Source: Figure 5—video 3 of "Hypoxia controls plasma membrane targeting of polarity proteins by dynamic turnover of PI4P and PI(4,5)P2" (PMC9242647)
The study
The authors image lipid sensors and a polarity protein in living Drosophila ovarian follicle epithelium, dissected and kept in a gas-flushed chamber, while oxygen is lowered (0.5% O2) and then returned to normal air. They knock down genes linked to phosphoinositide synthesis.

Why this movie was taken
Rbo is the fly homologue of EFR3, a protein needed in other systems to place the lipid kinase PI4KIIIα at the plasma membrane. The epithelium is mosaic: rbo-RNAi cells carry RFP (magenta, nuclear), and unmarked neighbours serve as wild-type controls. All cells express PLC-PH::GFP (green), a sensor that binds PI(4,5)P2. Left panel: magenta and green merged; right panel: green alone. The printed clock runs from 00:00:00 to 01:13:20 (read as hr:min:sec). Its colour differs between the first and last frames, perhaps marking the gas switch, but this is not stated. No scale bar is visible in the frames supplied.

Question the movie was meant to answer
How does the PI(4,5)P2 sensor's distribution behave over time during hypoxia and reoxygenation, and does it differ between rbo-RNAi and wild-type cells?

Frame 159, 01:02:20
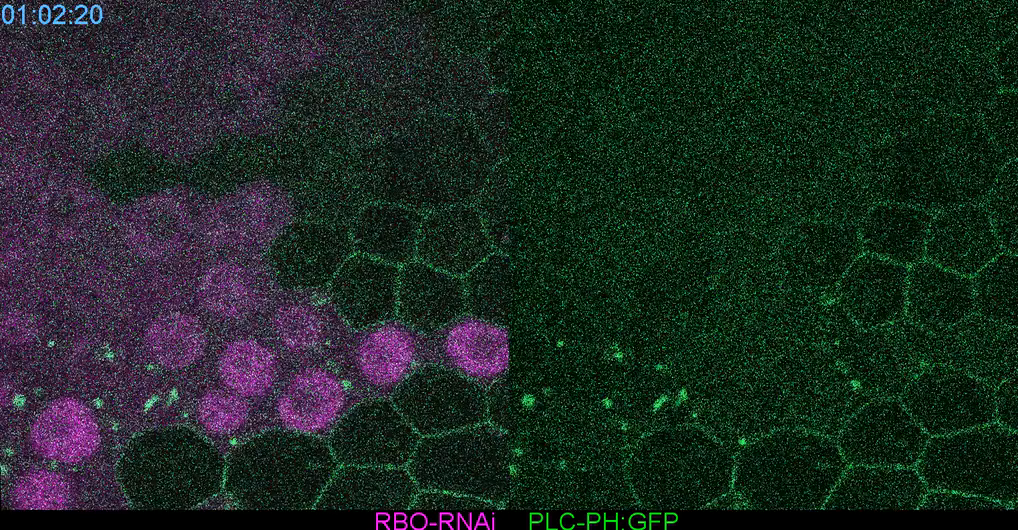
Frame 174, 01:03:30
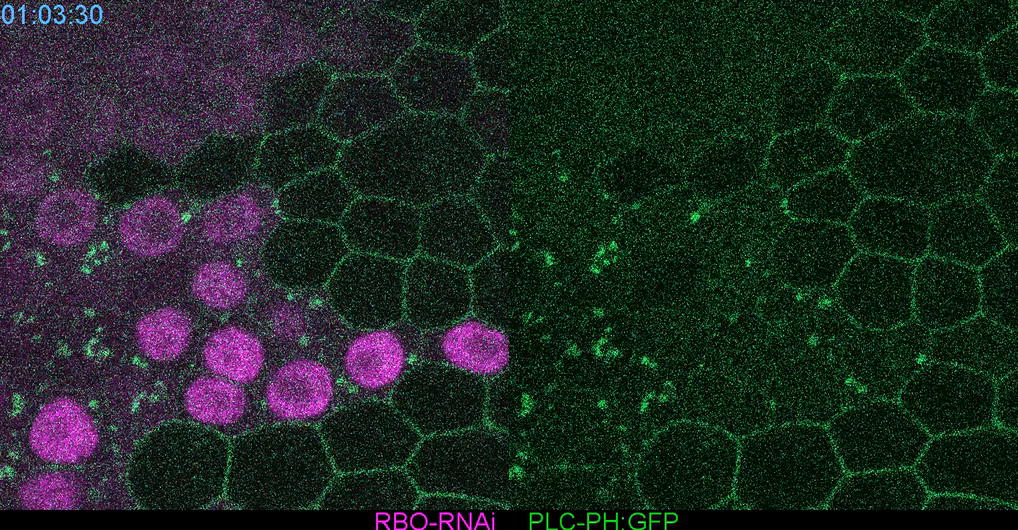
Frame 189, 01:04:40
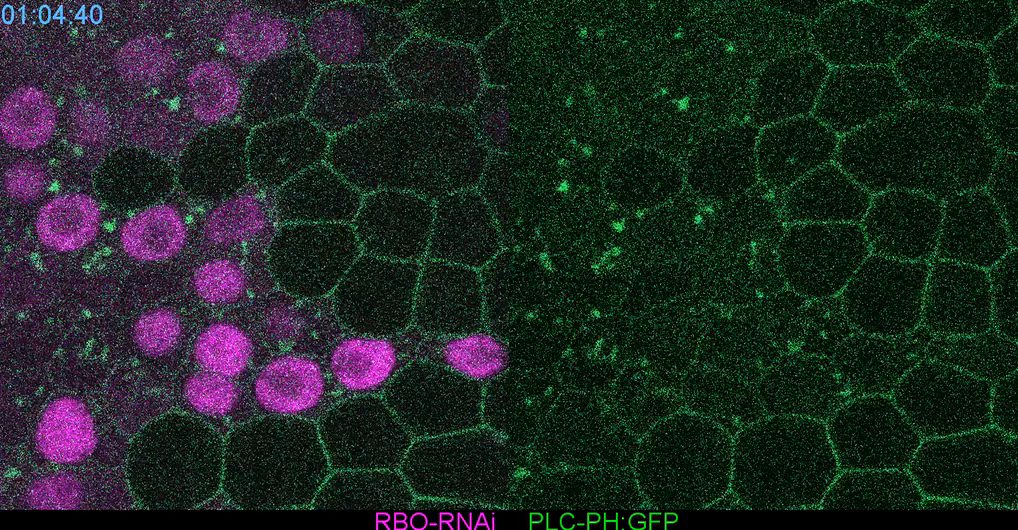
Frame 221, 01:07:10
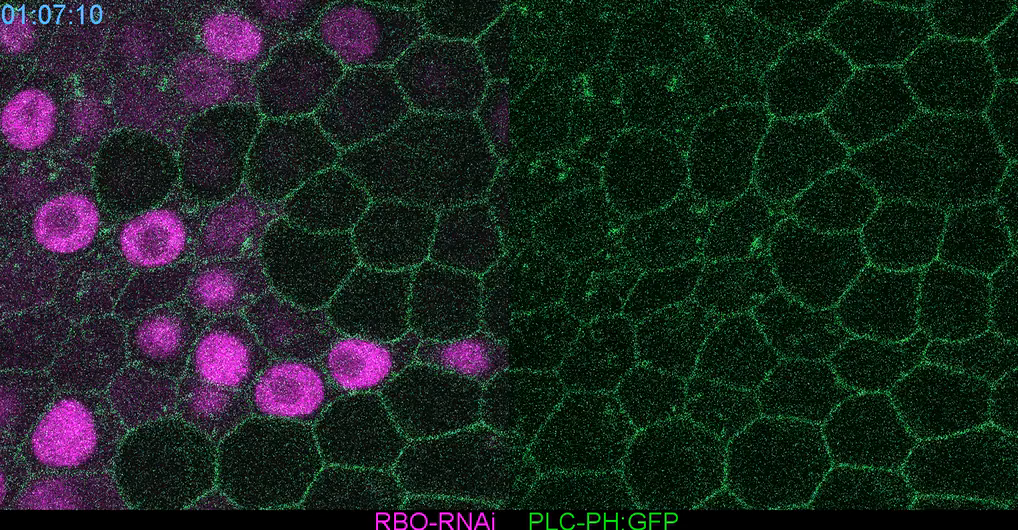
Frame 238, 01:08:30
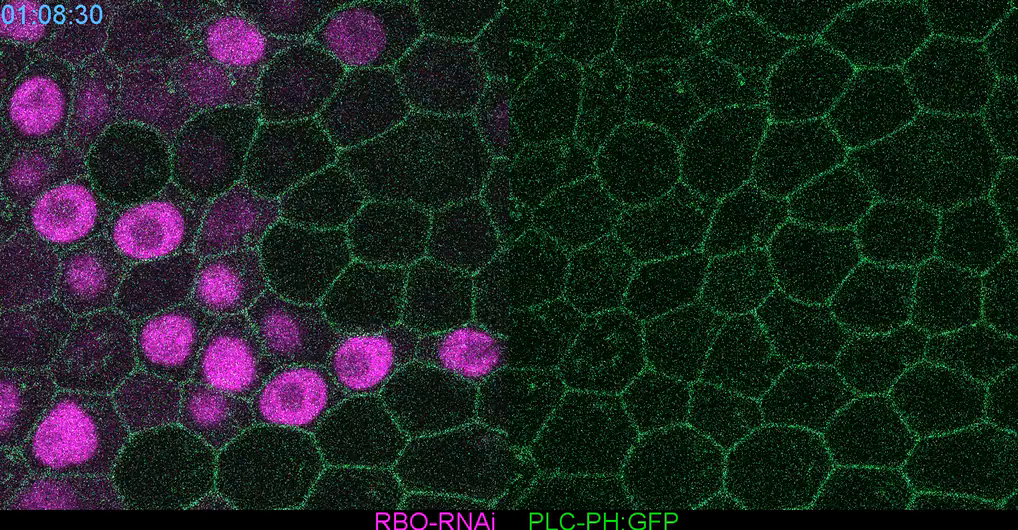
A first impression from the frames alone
Transient PLC-PH::GFP puncta precede border recovery only in rbo-RNAi cells. Seen: as knockdown nuclei regain RFP, the sensor collects in bright puncta while borders between these cells stay unresolved. Puncta then dwindle as borders strengthen, and the sequence repeats from region to region. Controls go straight from haze to outlines. Inference: PI(4,5)P2 may first form on internal membranes (Golgi or endosomal PI4P routes) or on local plasma-membrane patches when PI4KIIIα is poorly placed. Not established: what the puncta are, or whether their material reaches the membrane.

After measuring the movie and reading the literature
Brief lipid-sensor spots before cell borders recover
When oxygen returns, fly cells with little Rbo briefly gather a membrane-lipid sensor into bright spots before it goes back to their borders, while normal neighbours in the same image go almost straight to borders; the source paper already reports this.

First, what could not be tested: no marker, membrane dye, binding-dead sensor or other focal plane is available, so what the spots are, and what causes them, is open. Two comparison movies also did not confirm a general rule: by count, PI4K-3KD shows no clear RNAi excess (38 isolated spots against 50 in wild type), and ttc7-RNAi shows no transient wave.

What is seen is clear. When air returns, wild-type follicle cells move the PI(4,5)P2 sensor from haze to outlines. Rbo-depleted neighbours first gather it into bright spots and regain outlines later. One detector gave 488 detections in the knockdown area and 44 in wild type over 37 distinct frames, about eight-fold more per area. A second, noise-scaled detector that sets aside spots on lines gave 551 against 41, with the knockdown denser in 38 of 38 frames, then 27 against 24 later. Both read zero at the end of hypoxia. The 41 isolated wild-type detections mean that 'only' should be read as 'overwhelmingly'; they form no clear wave. These are repeated detections in one movie, not counts of cells.

The order holds in 3 of 3 regions: puncta peak at frames 170, 180 and 195, and local borders reach half-recovery at 191, 198 and 221, against 163 in wild type. Borders already strengthen while puncta fade, so the phases overlap. Duplicate frames were removed, and a focus or display fault would not single out one genotype in the same image.

The behaviour repeats in PI4KIIIα-RNAi (120 against 52, denser in 15 of 18 frames). By eye it is weak in PI4K-3KD and absent from the all-wild-type movie, which was not counted.

The favoured cause, inferred, is that PI4P returns first on internal membranes and some becomes PI(4,5)P2 there until the plasma membrane refills. P4M puncta are present in rbo-RNAi cells, but wild type has them too. Free sensor revealing a standing internal pool, or patches at the cell edge, remain possible.

None of this is new. The paper states the result in its text, shows it in Figure 5A and in the kymograph of Figure 5C, reports it for PI4KIIIα-RNAi and PI4K-3KD, and discusses the same cause and the same unknowns. Figures 3, 6 and Figure 5 supplement 1 add only recovery curves and Rbo controls. The first reader correctly rediscovered a published result; I add a count and local timing.

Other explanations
1. Sensor redistribution only (about 22%): a standing internal PIP2 pool becomes visible while sensor is free and PM PIP2 is low. For: puncta fade as borders fill; the paper makes this caveat for P4M. Against: no puncta at end of hypoxia when sensor is free, but ATP loss may have emptied that pool. Not excluded.
2. PM patches or endocytic structures near the PM (about 12%). For: many spots lie near cell edges and vertices. Against: others look internal. One plane and no membrane dye cannot settle it.
3. Protein aggregation or autofluorescence (about 5%). Against: gone within minutes and strongly RNAi-biased. No binding-dead control.
4. Focus, display scaling or noise (about 1%). Against: RNAi denser than WT in 38 of 38 frames of the same images, and zero at end of hypoxia. WT puncta in other focal planes cannot be tested from one plane.

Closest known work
PMC9242647 (opened, source paper): same movie, puncta, WT contrast, order and proposed cause. Left as new: only a count, the region-by-region timing, and the weak counts in the PI4K-3KD and ttc7 movies. It cites Nakatsu 2012 and Dong 2016 for more PIP2-positive vesicles in PI4KIIIα knockout MEFs; not opened, known only through that sentence, and about knockout cells rather than reoxygenation. PMC11661448 (not opened; abstract opening seen in checks results): EFR3 recruits PI4KA to the PM; related machinery, no such puncta in what I saw.

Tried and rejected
A low-threshold counter mixed puncta with border pieces and was replaced. The first stack script ran out of memory. My claim that PI4K-3KD repeats the wave is now limited to by-eye: the count did not confirm it. My claim that WT detections are probably border pieces was tested: 61 of 102 lay on lines, 41 did not, so it is only partly borne out. Literature searches found no independent report of such puncta after ATP recovery.

